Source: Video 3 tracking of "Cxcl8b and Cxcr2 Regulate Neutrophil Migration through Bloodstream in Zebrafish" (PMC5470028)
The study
The authors injure the tails of anaesthetised zebrafish embryos (about 56-58 hours post fertilisation), block chemokine signals or a receptor, and follow neutrophils in living animals.

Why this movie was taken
It belongs to the set examining neutrophils in the circulation after severe damage (caudal fin transection including a little muscle). The embryo is probably a Cxcl8a morphant (splice-blocking morpholino injected at the 1-cell stage). It is double transgenic, Tg(BACmpx:GFP) x Tg(fli1a:EGFP): neutrophils and blood vessels are both green. Single panel, described as a zoom of the caudal hematopoietic tissue; the authors counted circulating cells in the caudal vein. The printed clock runs 00:00:00 to 00:05:06, about 5 min; stated interval 10.5 s. Time after injury and scale are not given. Any arrowheads are author-added tracking marks.

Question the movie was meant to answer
Do neutrophils travel in the tail vessels of this embryo during the recording, and if so how many?

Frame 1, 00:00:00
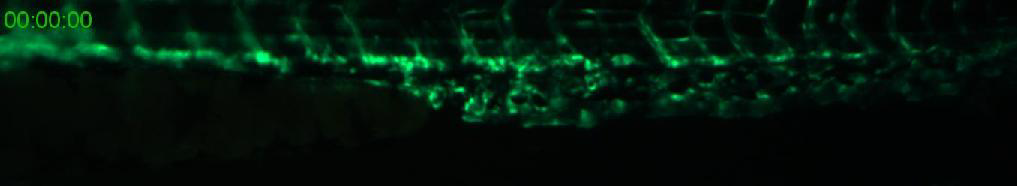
The caudal hematopoietic tissue is both a blood-forming niche and a neutrophil store. Endothelial cells expressing fli1a:EGFP outline its plumbing: intersegmental vessels rise between the somites from the bright axial vessel line, probably mainly the dorsal aorta, and the honeycombed caudal vein plexus begins behind the dark, unlabelled yolk extension. Blood normally runs tailward in the aorta and returns headward through the plexus and caudal vein.

In other zebrafish work, Cxcl12–Cxcr4 signalling holds neutrophils in this niche [PMC6684839], while Cxcl8 acting through Cxcr2 is thought to favour their release and recruitment to wounds. Neutrophils are almost absent from the blood of uninjured larvae but appear there within hours of tail transection [PMC7604347]. If this is the Cxcl8a morphant, the experiment asks whether they still enter the blood when that chemokine is depleted.

At this level the vascular network looks continuous, with dark lumens and tissue pockets between its labelled walls; the wound itself cannot be identified. Compact bright bodies in the plexus could be resident mpx:GFP neutrophils, but endothelial junctions or overlapping walls, carrying the same fluorophore, could look alike. One frame cannot show flow or circulating cells. Movement must distinguish them: with roughly 10 s between frames a very fast neutrophil could be missed, whereas a slowly carried, rolling or crawling one should reappear.

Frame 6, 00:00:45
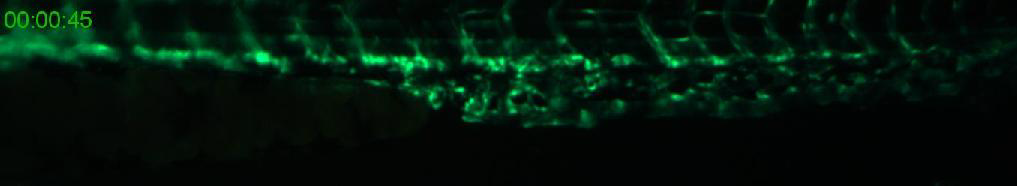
A neutrophil is probably already travelling headward in the venous return. A faint body brightens at the front of the caudal vein plexus at 0:18; at 0:27 it is a dash just above the yolk extension, at 0:36 a pair of spots farther headward, and at 0:45 a smear farther still, along the underside of the axial vessel where the posterior cardinal vein should run. From 0:27 to 0:45 it covers about two and a half trunk intersegmental-vessel spacings. If those are 80–100 µm, that is roughly 11–14 µm/s, about a hundred times faster than crawling.

The dashes and split spots probably arise because each frame gathers light over much of its 9 s interval, so a vessel-borne cell is drawn out along its path while fixed walls stay sharp. Where this cell entered the blood is not seen: it could have left the niche at the plexus front or come from farther down the tail undetected. The authors put no mark on it.

Most compact bodies in the plexus keep their places, as endothelial walls or neutrophils held in the niche would. Red cells carry no label, so this one cell is the only direct sign that the vein is flowing. If this is the Cxcl8a morphant, a neutrophil can still be in the circulation, though how it got there remains open.

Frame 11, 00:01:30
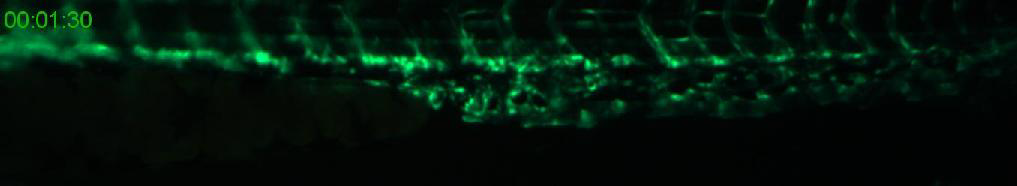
The vessel-borne neutrophil completes its passage headward and leaves the field. At 0:54 it is a diffuse dash over the front half of the yolk extension, and by 1:03 a smear at the head-side limit of the view, still following the venous line just beneath the axial vessel. It covers about three and a half trunk-vessel spacings in those 18 s, roughly 16–20 µm/s on the assumed spacing, so it does not arrest or leave the vein within view. The pace is that of a cell carried by slow venous flow or rolling with brief contacts; the frames do not separate these.

From 1:12 to 1:30 no further cell is seen in the vein or the axial vessel, so traffic is intermittent rather than a steady stream.

In the niche most compact bodies stay where they were, which suits endothelial walls and junctions or quietly held neutrophils. One small body in the middle of the plexus is starting to stretch headward by 1:30 while its neighbours stay fixed, the first hint that some of these bodies are motile cells rather than vessel wall.

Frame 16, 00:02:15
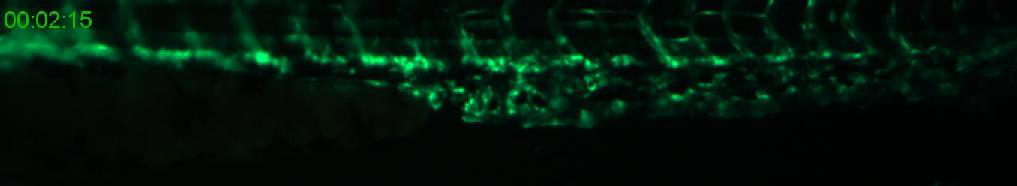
Some neutrophils are probably crawling within the niche while the vessels beside them carry no visible traffic. In the middle of the caudal vein plexus the body that had begun to stretch headward draws out further at 1:39, then rounds up about its own width ahead by 1:48 and settles there. A second, dimmer body a short way toward the tail also shifts headward over the same half minute. Each moves roughly 10–15 µm on the assumed vessel spacing, while bright walls right next to them stay fixed, so this is not movement of the embryo.

Stretching and then gathering up is how a crawling leukocyte advances, and about 15 µm/min is a plausible neutrophil pace but fast for an endothelial cell in an established wall. Both carry the same fluorophore, so identity still rests on behaviour.

Most other compact bodies keep their places and are walls, junctions or held neutrophils. No cell is seen rolling or being carried in the vein or axial vessel during these 45 s. If this is the Cxcl8a morphant, neutrophils in the niche are still able to move locally, even though none is seen entering the blood here.

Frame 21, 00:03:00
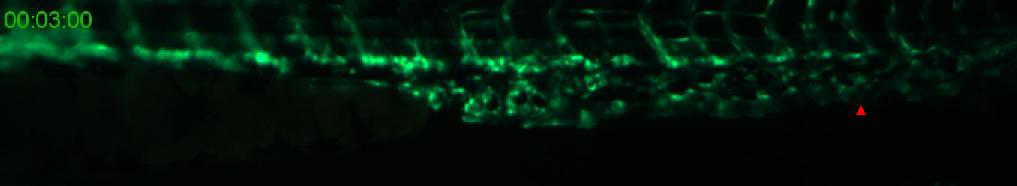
Neutrophil traffic reappears at the tail end of the plexus. At 2:33 a body arrives there as a short dash ending in a bright spot, and the spot is still in that place at 2:42, 2:51 and 3:00, where nothing stood before. A neutrophil has probably been carried in and caught on the wall of the plexus, though a very small channel could also have trapped it.

At 2:42 a faint dash lies along the axial vessel line near the tail tip, probably a cell in the aorta; one frame does not show its direction. At 3:00 the authors' tracking mark appears for the first time, below the ventral edge of the plexus, and a faint dash runs from the tail-tip side toward it along the ventral vein, so a travelling cell is there to be marked. A small new body also appears beside the axial vessel nearby.

The simplest guess is that cells reach the tail through the aorta, turn at its end and enter the vein, where one lodges and another passes on; the turn itself is not seen, and local release is not excluded. If the marked dash continues headward, that would support venous flow and show that Cxcl8a depletion, if this is the morphant, does not abolish neutrophil circulation.

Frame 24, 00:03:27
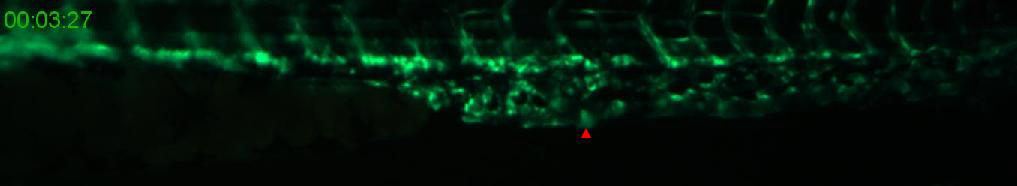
A neutrophil is travelling headward through the ventral caudal vein, the normal direction of venous return. It is visible as a faint dash that shifts headward with the authors' mark at 3:09, 3:18 and 3:27, each time along the ventral margin of the plexus, where the walls do not change. The wide bright body above the 3:27 mark was there before and is wall or a parked cell; the traveller is the oblique dash below it.

From 3:00 to 3:27 the centre of the dash covers about six trunk-vessel spacings, on average roughly 20 µm/s if these are 80–100 µm. It slows from step to step, from about 25 to about 15 µm/s, as it passes from the narrow tail vein into the broad, branching part of the plexus. Spreading of flow over more channels would do this, and so would growing contact with the endothelium. In other work, red cells in a plexus of 32-hour embryos were modelled with inflow up to 60 µm/s [PMC5054008], so rolling or weak flow in this anaesthetised, injured fish are both possible.

At the tail end, the body that lodged earlier stays in place, and the new body beside the axial vessel creeps a few micrometres dorsally. If this is the morphant, Cxcl8a depletion does not abolish circulation, though the cell's origin remains unknown.

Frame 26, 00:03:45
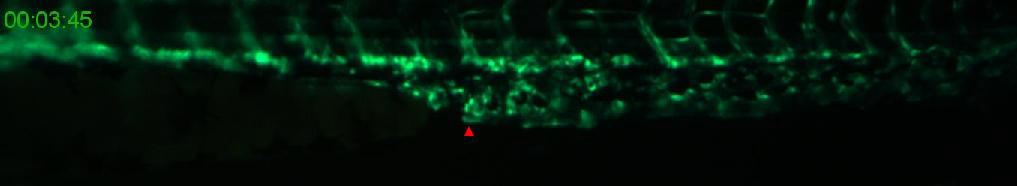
The tracked neutrophil continues headward along the ventral caudal vein to the front of the plexus, where it slows. At 3:36 it is a long, thin dash along the ventral edge, longer than one trunk-vessel spacing. By 3:45 it is a compact, much brighter body just above the mark, at the front of the plexus beside the end of the yolk extension. Nothing so bright was in that place before.

The centre advances a little over one trunk-vessel spacing in each 9 s step, roughly 10–14 µm/s, somewhat slower than before. A dash becoming a compact body means that the cell spent most of that frame in nearly one place. The body is taller than it is long, so the cell is probably turning dorsally through the front channels of the plexus toward the posterior cardinal vein, perhaps with a brief tether to the endothelium. Slow flow in the bend would look the same.

A lasting arrest or an exit into tissue is not evident in this interval. The wide body above the 3:27 mark stays behind and is not the travelling cell; in the niche nearby, a few compact bodies shift slightly, as crawling neutrophils would.

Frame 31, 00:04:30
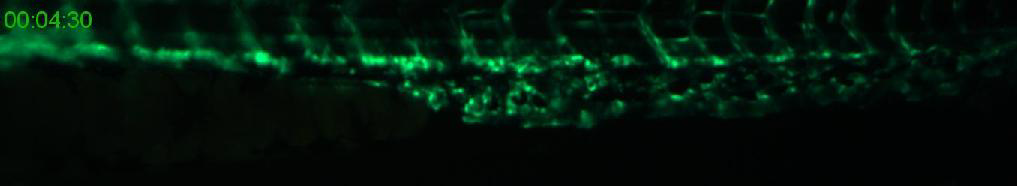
The tracked neutrophil leaves the caudal vein plexus and drains headward toward the posterior cardinal vein. The compact body of 3:45 is gone at 3:54, replaced by a dash that climbs around the end of the yolk extension, ahead of the authors' mark. At 4:03 a faint body lies farther on, again ahead of the mark, on the venous line beneath the axial vessel. This is the expected route back to the heart, the one the earlier unmarked cell followed.

Its pace is roughly 10 µm/s through the bend and about 15 µm/s beyond it, so it speeds up again once in the single larger vein. A slowing in the plexus followed by recovery fits transient contact with the endothelium or slower flow through parallel channels, with no lasting arrest.

From 4:12 to 4:30 there is no mark. Very faint brightenings along the vein at 4:12 and 4:21 may be the same cell continuing headward, but they are near the limit of detection.

Beside this route, a compact body at the front of the niche creeps headward by nearly 10 µm in these 45 s, and another in the middle of the plexus moves ventrally, probably crawling neutrophils. The body that lodged near the tail tip is still there at 4:03.

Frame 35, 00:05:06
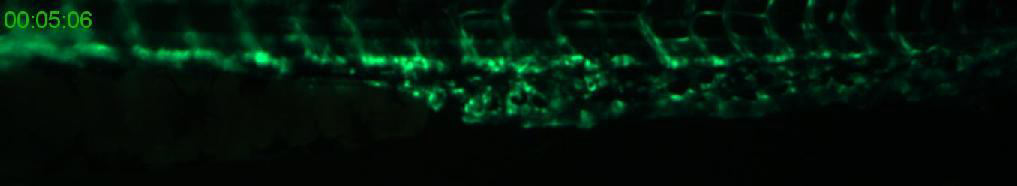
The vein carries at least one more glimpse of traffic before the recording ends. At 4:48 a body appears for a single frame at the head-side limit of the view, where the first neutrophil left. It is unmarked. It could be the tracked neutrophil leaving, 45 s after it was last clearly seen, or a different cell; one frame gives neither direction nor identity.

The niche is not entirely still. The body at its front keeps creeping headward, and one in the distal plexus moves about 10 µm in 36 s, while the bright vessel walls around them stay fixed. Speeds of roughly 10–20 µm/min suit crawling neutrophils. The many bodies that never move are best read as endothelial walls and junctions, with some neutrophils held among them.

Over five minutes the recording therefore supports at least two headward passages through the veins, one at 0:18–1:03 and one at 3:00–4:03, and one cell probably caught in the distal plexus at 2:33. If this is the Cxcl8a morphant, neutrophils can still circulate, lodge and crawl without normal Cxcl8a. Whether release from the niche is reduced needs a matched injured control and more embryos.

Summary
The caudal hematopoietic tissue stores neutrophils beside the vessels that can carry them away. Blood normally runs tailward in the aorta and returns headward through the caudal vein plexus. Here fli1a:EGFP endothelium outlines that circuit, and mpx:GFP neutrophils share its label. At 0:18 an unmarked neutrophil becomes detectable at the front of the plexus, runs headward along the venous line above the yolk extension and leaves the view at about 1:03. Between 1:30 and 2:15 no cell is carried past, but small bodies in the niche stretch and creep headward, probably crawling neutrophils. At 2:33 a body arrives at the tail end of the plexus and stays, probably caught on the wall.

At 3:00 the authors mark a second travelling neutrophil in the distal ventral caudal vein. It passes headward as a dash, slows from about 25 to 10–14 µm/s, is briefly compact at the front of the plexus at 3:45, and drains toward the posterior cardinal vein by 4:03. A body flashes at the head-side edge at 4:48. Speeds rest on an assumed vessel spacing of 80–100 µm. Most of the bright bodies never move and are probably endothelial.

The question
Yes: neutrophils travel in the tail vessels during these five minutes, at least two of them headward in the veins (0:18–1:03 and 3:00–4:03), plus one that probably lodges at 2:33. The authors mark only the second; the first is seen in the vein in front of the plexus, perhaps outside the stretch they counted. The faint dash in the axial vessel at 2:42 and the body at 4:48 could be further cells or the same ones, so two is a minimum. If this is the Cxcl8a morphant, circulation is not abolished, but reduced release cannot be judged here. Marks in two other embryos of the set follow six cells and one, with treatments that I cannot assign.

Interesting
First, the marked cell slows steadily through the plexus, nearly stops at its front, then speeds up in the single vein. Flow divided among parallel channels or brief selectin-like tethering could explain it. I am fairly sure of the slowing, not of its cause. Imaging at many frames per second with labelled red cells would compare neutrophil and blood speed, and blocking selectins would test adhesion.

Second, one body arrives at the tail end of the plexus and stays for at least a minute and a half while another passes by. Capture there could be the first step of recruitment toward the wound; in mammals chemokine signals, including CXCL8, trigger integrin-mediated arrest [PMC8453019]. If this is the Cxcl8a morphant, such arrest may use other signals. One event is weak evidence. Following arrested cells for an hour, with and without Cxcl8a, would show whether they leave the vessel.

Third, some niche bodies crawl at roughly 10–20 µm/min while most stay put. In other larvae most neutrophils freed from this niche crawl along the outside of vessels and only some enter the blood [PMC7604347], so crawling here may be an exit route in its own right. Red neutrophils over green vessels would identify the crawlers and show which side of the wall they are on.

